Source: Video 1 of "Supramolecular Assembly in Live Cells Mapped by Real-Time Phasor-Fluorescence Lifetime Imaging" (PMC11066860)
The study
The authors design a fluorescent peptide, 1·TAT, whose chemical cage is removed by hydrogen peroxide to give peptide 2. They follow its molecular state by fluorescence lifetime imaging with phasor analysis (phasor-FLIM), in solution and in cultured cells.

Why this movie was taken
It is a cell-free test of the lifetime read-out; there are no cells in the field. 1·TAT is imaged with H2O2 present. The signal comes from the naphthyl diimide (NDI) dye built into the peptide. In the paper's matching cell-free image, red marks the longer lifetime (about 2.2 ns, free molecules) and blue the shorter one (about 0.75 ns, assembled peptide). Green is not explained in the text available. Single panel; the clock, read as h:min:s, runs from 0 to about 5 h 05 min. The white scale bar has no printed length. The column of dark round spots at the right edge is not identified.

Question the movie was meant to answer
Does the fluorescence lifetime of the peptide change over time with H2O2, and if so, when and where in the field?

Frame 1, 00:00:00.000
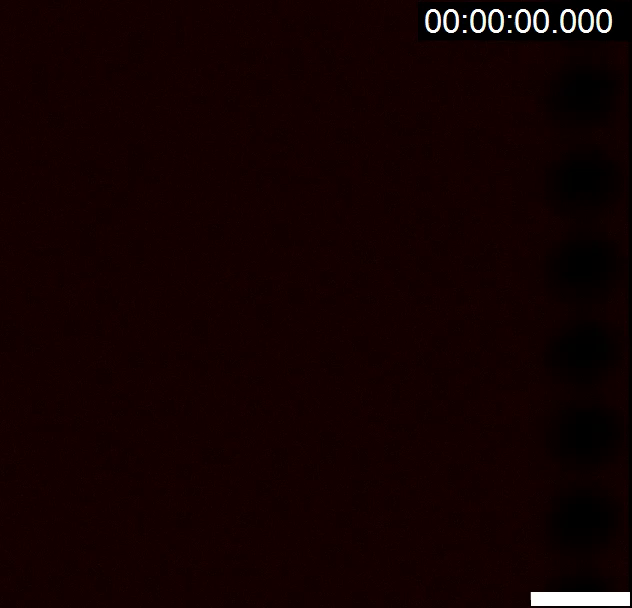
The system here is a peptide in solution with no cells: 1·TAT, a caged precursor carrying an NDI dye, mixed with hydrogen peroxide. Peroxide oxidises the cage, probably an arylboronate that then falls away and takes the TAT segment with it, leaving peptide 2. TAT is known elsewhere as a strongly cationic, cell-penetrating sequence, so while attached it probably also keeps the molecules soluble and apart. Once freed, peptide 2 can assemble, and packing the NDI dyes together would be expected to open fast non-radiative routes and shorten their excited-state lifetime from about 2.2 to 0.75 ns. Lifetime therefore reports the dye's molecular surroundings and, unlike brightness, depends little on concentration. It reads assembly rather than cage removal itself, so uncaging could run ahead of any visible change.

At time zero the peptide is in its free, dispersed state: the long-lifetime class fills the solution almost evenly, with no short-lifetime patches or bright aggregates. Emission is very weak, detectable mainly after brightening, so the fine mottling is best read as noise. The unidentified row of round spots at one edge gives almost no dye signal, so nothing about peptide state can be read there. The test is whether peroxide shifts this uniform population, and where first.

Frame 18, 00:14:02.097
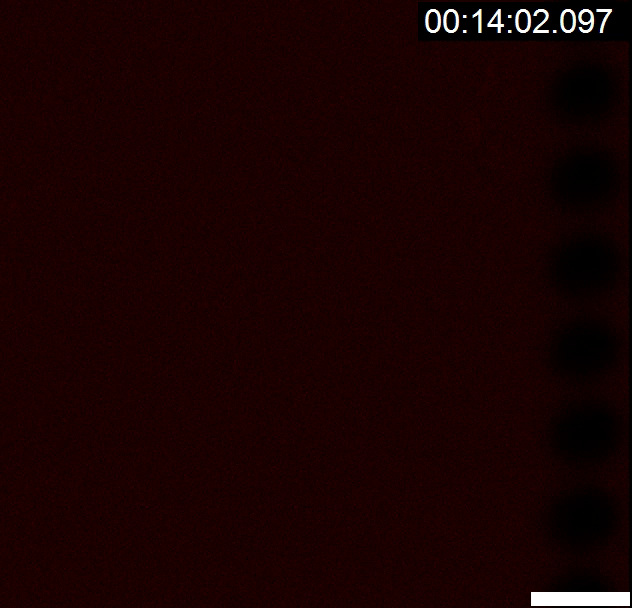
The peptide is still free and dispersed after 14 minutes with peroxide: the whole solution stays in the long-lifetime class, with no short-lifetime signal anywhere. Any uncaging so far has therefore not produced detectable packing of the NDI dyes, perhaps because too little peptide 2 has built up to nucleate assembly.

Emission does rise gradually and almost evenly across the solution, most clearly after about 6 minutes. Well-mixed chemistry, such as cage loss relieving some quenching of the dye, could do this, but so could more peptide entering the focal plane or drift in focus or laser power; brightness alone cannot separate them.

A few faint brighter patches of long-lifetime signal appear near the row of spots by 4 minutes and stay in place, fading into the brightening background. Freely diffusing molecules would not hold position, so these are probably peptide adsorbed to a surface or particle. They give no lifetime evidence of assembly.

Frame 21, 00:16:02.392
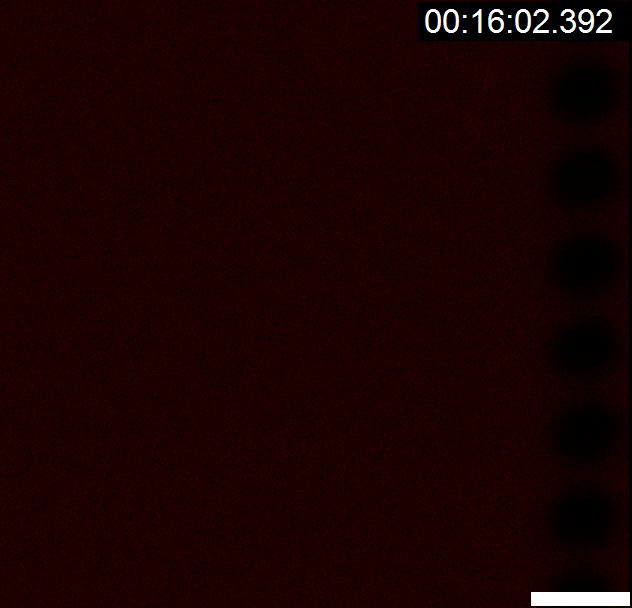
The peptide remains free and dispersed at 16 minutes: the long-lifetime class still fills the solution, with no clear short-lifetime signal. Two more minutes with peroxide have therefore not packed enough NDI dyes together to register. Either uncaging is still slow, or peptide 2 is building up below the level it needs to assemble; a lifetime that reads packing cannot tell these apart.

Emission continues its slow, even climb and is now about half as bright again as at the start, so whatever brightens the solution is gradual and has not stalled. The faint long-lifetime patches beside the row of spots are still just detectable in the same place, which fits peptide held on a surface or particle rather than diffusing freely. If assembly starts at surfaces, such sites would be reasonable places for it to begin, but that is a guess, as their signal is too weak here to show a convincing lifetime shift.

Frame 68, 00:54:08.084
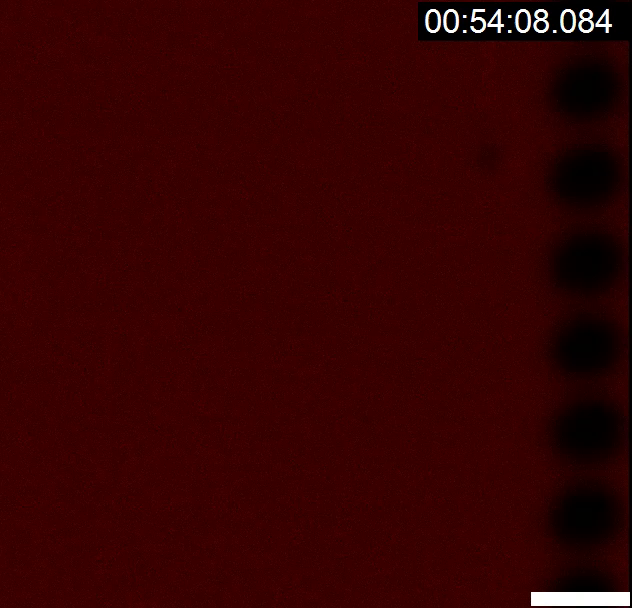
The peptide is still free and dispersed at 54 minutes, but its emission has climbed steadily, doubling since 16 minutes and reaching about three times its starting level in displayed brightness, with the whole solution in the long-lifetime class and no short-lifetime foci. The row of spots stays dark, which argues against a general background offset.

More light without a visible lifetime change suggests that more dyes are emitting in much the same state. Cage loss could do this throughout the solution by breaking up non-emissive dye complexes, but peptide gathering in the focal plane or laser drift remain possible. Either way, NDI packing is not yet detectable, so assembly lags any uncaging.

Beside the row, the site of one early long-lifetime patch turns from about a tenth brighter than the solution to about a fifth dimmer, as a small dim spot that appears by about 22 minutes, deepens and stays put. Something held there now emits less than the free peptide around it: a particle excluding dye, or peptide becoming quenched before any lifetime change can be read.

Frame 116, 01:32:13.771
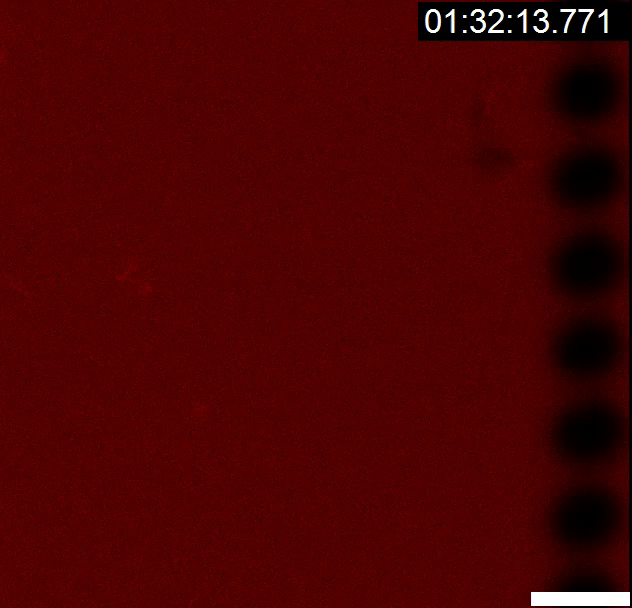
The peptide now begins to gather locally, while the bulk solution remains free and dispersed. Irregular clumps, about 7 to 9 per cent brighter than the solution, appear far from the row of spots: a faint one from about 1 h and a second nearby at 1 h 18 min, where nothing was visible two minutes before. Both change outline but barely move, so they are probably peptide-rich aggregates that have settled on or attached to a surface; the second's abrupt arrival favours settling over growth in place. Two smaller ones are brief or mobile, one seen only at 1 h 26 min and another elsewhere at about 1 h 32 min. All stay in the long-lifetime class, so tight NDI packing is not shown; the dyes may be loosely held, or free peptide in the same pixels may outshine a few quenched ones.

Overall emission keeps climbing gradually, consistent with continuing uncaging but not proof of it.

The dim spot beside the row spreads, and from about 1 h 12 min a second dim patch with a brighter fringe appears above it, again where an early long-lifetime patch had been. An inert particle now looks less likely than surface-held peptide that is becoming quenched, or out-of-focus aggregate blocking light.

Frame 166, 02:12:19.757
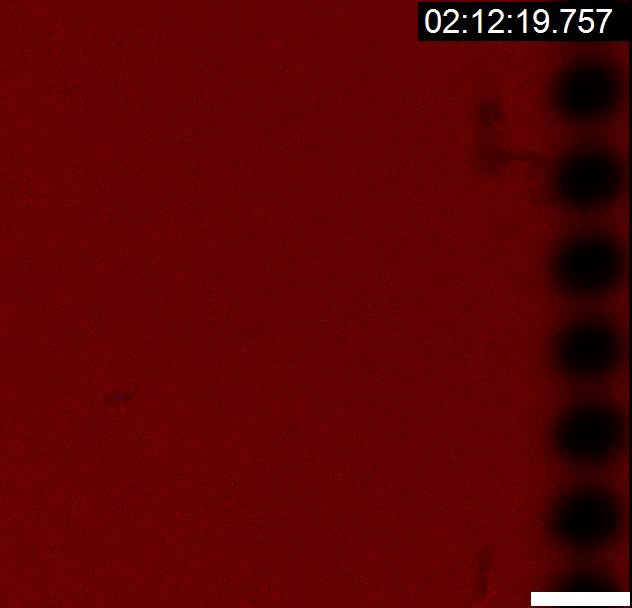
The first sign of tightly packed peptide appears between about 2 h 06 min and 2 h 12 min: far from the row of spots, a small irregular patch, first seen as a dim mark at about 2 h 02 min, carries a weak short-lifetime signal mixed with the long-lifetime class, slight at 2 h 06 min and clearer by 2 h 10 min. Its margin is up to about a fifth dimmer than the surrounding solution, which fits NDI dyes packed closely enough to quench one another, probably in an assembly of peptide 2, though exclusion of free peptide would also dim it. One faint patch is tentative evidence and must persist or grow to be convincing.

The bulk stays free and dispersed while its emission keeps rising slowly, so any assembly is local. The brighter long-lifetime clumps fade together by 1 h 46 min, and the light they add itself shrinks, so the brightening solution has not simply hidden them; they may have dispersed, drifted out of focus or begun to quench.

Beside the row, the dim material joins up and reaches toward a spot, and a separate dim rod appears further along at 2 h 12 min. Both could be quenched or light-blocking aggregate, but neither shows a clear short lifetime.

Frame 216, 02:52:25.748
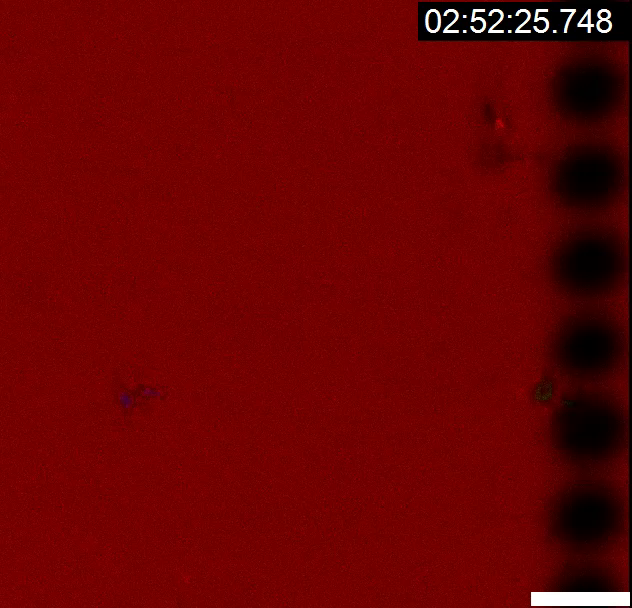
Short-lifetime peptide persists and spreads at the first site, which strengthens the case for tightly packed NDI dyes, probably in an assembly of peptide 2. At first the signal comes and goes: it gives way to a brighter long-lifetime spot around 2 h 18 min, returns at 2 h 30 min as a narrow short-lifetime streak, and almost vanishes at 2 h 40 min. From 2 h 44 min it stays, now as a larger, two-lobed patch lying across the earlier streak's direction. Because the outline keeps changing while the patch stays roughly in place, the aggregate is probably loosely anchored, turning or crossing the focal plane as it gains material; growth and reorientation cannot be fully separated.

A third lifetime class, which the legend does not explain, appears first at 2 h 44 min, in a speck within the dim material beside the row. The speck had been long-lifetime and returns to that class by 2 h 52 min. A dim aggregate in this class then lies against the row at 2 h 52 min. Both may be mixtures of free and packed peptide or another packing state, and the aggregate's sudden arrival fits drifting in as well as growing there.

The bulk stays free and brightens slowly. The dim rod was gone two minutes after it appeared, so it was mobile or transient, while the dim material beside the row persists.

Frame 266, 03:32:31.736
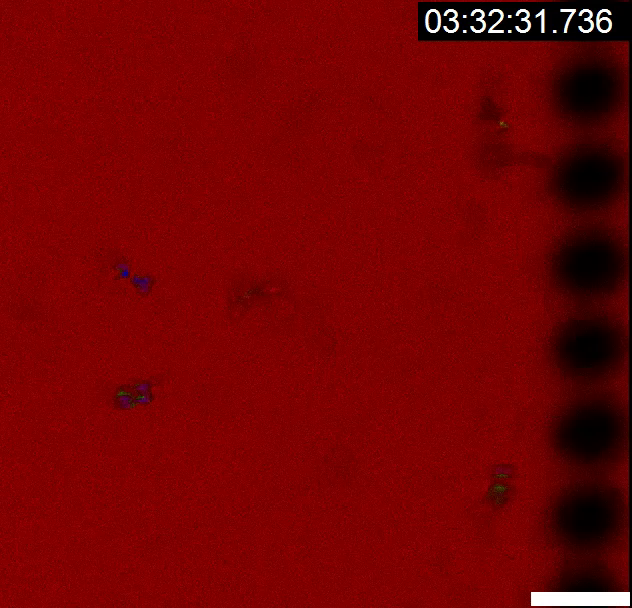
Tightly packed peptide is becoming more abundant, but in discrete aggregates rather than across the solution. The first short-lifetime aggregate persists, strengthens by 3 h 12 min and becomes compact by 3 h 26 min, when a second, two-lobed one appears nearby, absent two minutes earlier. So sudden an arrival suggests that it settled from solution or drifted into focus, probably after assembling elsewhere. Yet it lies almost exactly where the long-lifetime clump of 1 h 18 min had been, so that spot on the surface may hold peptide well or keep a residue that catches it; one match could also be chance.

The aggregate against the row is gone by 2 h 54 min, so it was mobile or transient. Others lie near the row at 3 h 26 min and, a little further along, at 3 h 32 min, the latter mostly in the unexplained third class, its stripes perhaps reflecting movement during scanning. That class also mixes with short lifetime in the first aggregate. The speck beside the row switches between long-lifetime and third class from scan to scan, with short lifetime mixed in at 3 h 04 min and 3 h 30 min, which fits a pixel-scale mixture of free and packed peptide, or noise in so small a signal, better than a fixed packing state.

Faint dim patches, and a dim clump in mid-solution at 3 h 32 min, may be out-of-focus aggregates. The bulk remains free and slightly brighter, so assembly still involves only part of the peptide.

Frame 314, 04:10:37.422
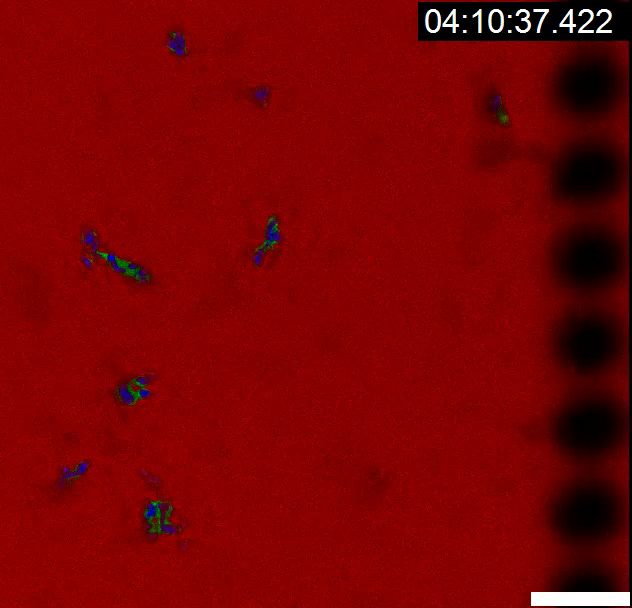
Packed peptide is now accumulating faster, still as separate aggregates within a free, dispersed bulk. Distinct short-lifetime aggregates rise from two or three to about eight, mostly far from the row of spots. One appears at 3 h 38 min, another at about 3 h 56 min, and two, one of them large, between 3 h 02 min past the hour of three and 4 h 04 min, within a single scan interval. Such abrupt arrivals suggest assembly elsewhere, followed by settling, after which most stay put.

Local growth or joining also seems to contribute: the two-lobed aggregate becomes a longer chain at 3 h 42 min, and a pair of short-lifetime spots in mid-solution becomes a continuous rod.

The unexplained third class spreads through the interiors of larger aggregates as well as their margins. In phasor analysis a pixel holding two species reads between them (PMC8840623), so packed peptide sharing pixels with free peptide in or above the aggregate could give this class; different NDI packing is also possible.

Dim material beside the row carries short-lifetime signal over a larger area from 4 h 04 min, after only flickering in the speck, supporting quenched aggregate there. The aggregate further along the row is gone by 3 h 34 min, when a short-lifetime one lies closer to a spot and fades to dim material by 3 h 40 min.

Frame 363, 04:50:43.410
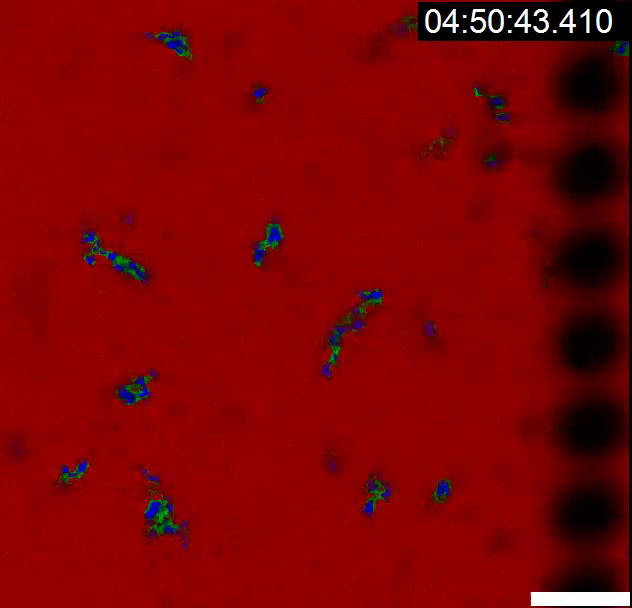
Packed peptide keeps building up and now occurs across the solution, with distinct short-lifetime aggregates rising from about eight to roughly fifteen and their area more than doubling, to nearly 3 per cent of the field. New ones reach the middle and the area near the row, so the earlier bias away from the row was probably chance settling.

Arrival still dominates: a long chain and a compact aggregate appear at 4 h 14 min and stay put, whereas a striped one seen at 4 h 22 min has left its place two minutes later. A dim patch in place since about 3 h 40 min becomes a short-lifetime aggregate between 4 h 42 and 4 h 44 min; so abrupt a change fits settling into focus, or landing there, better than gradual growth. Joining also adds material: at 4 h 34 min the chain gains a piece at one end, and an older aggregate far from the row suddenly gains several lobes, keeping about half as much area again after rearranging by 4 h 38 min.

Beside the row, the lower dim site gains short-lifetime signal from 4 h 22 min. A long-lifetime patch lay there at 4 min, so this place on the surface has probably held peptide from the start.

Most other older aggregates keep their shape, as expected for stable, surface-held assemblies. The bulk stays free and slightly brighter, so assembly has not visibly depleted it.

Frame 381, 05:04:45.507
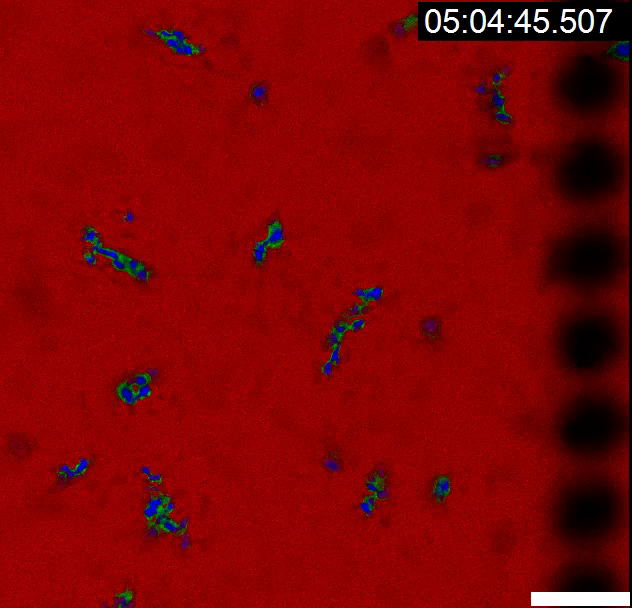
Assembly has slowed to small additions: peptide 2 probably remains packed in surface-held aggregates that mostly keep their place and outline, while the bulk stays free and shows no clear further brightening. Beside the row, a small piece lies at an aggregate's upper end by 4 h 50 min; a larger mobile one touches it at 4 h 52 min and is gone two minutes later, but some material stays and the upper end keeps gaining to the last frame. Contact can therefore leave peptide behind without the whole aggregate joining. Two faint patches acquire clearer short-lifetime signal, through growth or settling into focus. Another aggregate appears at the field's lower edge only in the last frame.

The third class changes to short lifetime and back inside stable outlines, often in dim pixels and rarely in bright ones, which fits uncertain assignment where photons are few. It also keeps returning to the same places, mainly aggregate margins, so part of it is probably a real mixture of packed and free peptide. The brightest short-lifetime cores outshine the bulk despite their shorter lifetime, suggesting that peptide is highly concentrated there.

Overall, the lifetime shortens locally after about a two-hour lag, and the bulk never leaves the long-lifetime class. Without a peroxide-free control, this movie alone cannot show that peroxide caused it.

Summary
In this cell-free system, peroxide is designed to uncage 1·TAT into peptide 2. If peptide 2 assembles, its NDI dyes pack and their lifetime falls from about 2.2 to 0.75 ns. Lifetime thus reports packing, not uncaging itself.

The peptide starts free and dispersed, with long lifetime and very weak emission throughout. For about two hours the main change is in brightness, which rises steadily across the solution, reaches about seven times its starting displayed level by the end and levels off only in the last minutes. Long-lifetime clumps form from about 1 h and fade by 1 h 46 min, so they do not demonstrate packing. Weak short-lifetime signal first appears in one small patch at about 2 h 06 min, comes and goes, and persists from 2 h 44 min. Distinct aggregates then accumulate, to about eight by 4 h 10 min and roughly fifteen by 4 h 50 min, covering about 3 per cent of the field at the end. Many arrive abruptly, probably by settling or drifting into focus, while others gain material or join into chains. Additions slow after that. Most late aggregates hold their place and outline, and the surrounding solution stays long-lifetime to the end.

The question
Yes, the lifetime changes, but only locally. The solution is uniformly long-lifetime at 0 and 54 min. The first, tentative short-lifetime patch appears far from the row of spots between 2 h 06 and 2 h 12 min; its persistence and spread from 2 h 44 min make the change convincing. Aggregates are mostly far from the row at 4 h 10 min but occur across the field by 5 h 05 min, while the bulk never leaves the long-lifetime class, although a small shift within that class would not show.

The movie answers when and where clearly for this focal plane, but peroxide's role only partly, because no peroxide-free control is shown. Assembly may also have begun earlier outside the plane. The third lifetime class is not defined; its preference for dim pixels and aggregate margins fits mixtures of free and packed peptide plus uncertain assignment.

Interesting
1. The bulk brightens well before short-lifetime aggregates appear and shows no visible loss as they accumulate. Cage loss may relieve dye quenching and continue to supply free peptide. I am confident of the rise, but not its cause; focus or laser drift could contribute. Test: measure peptide 2 by HPLC alongside emission, with peroxide-free and uncaged-peptide controls.

2. Some places hold long-lifetime peptide first and packed peptide later. A patch beside the row at 4 min turns dim by about 22 min and short-lifetime from 4 h 22 min, and the clump of 1 h 18 min fades before a short-lifetime aggregate appears on the same spot at 3 h 26 min. Surface-held peptide may slowly pack or catch drifting aggregates. Other early clumps have no such sequel, and the late changes are abrupt, so confidence in a true precursor is low. Test: three-dimensional lifetime imaging with photobleaching recovery, plus electron microscopy of timed samples.

3. Several aggregates become elongated or chain-like, and at least two gain material at an end. Smaller assemblies may stick end to end, or surface-held ones may capture drifting pieces. Confidence is high for the shapes, moderate for joining and low for any end preference. Test: faster volumetric imaging on passivated and untreated surfaces, adding differently labelled peptide late.

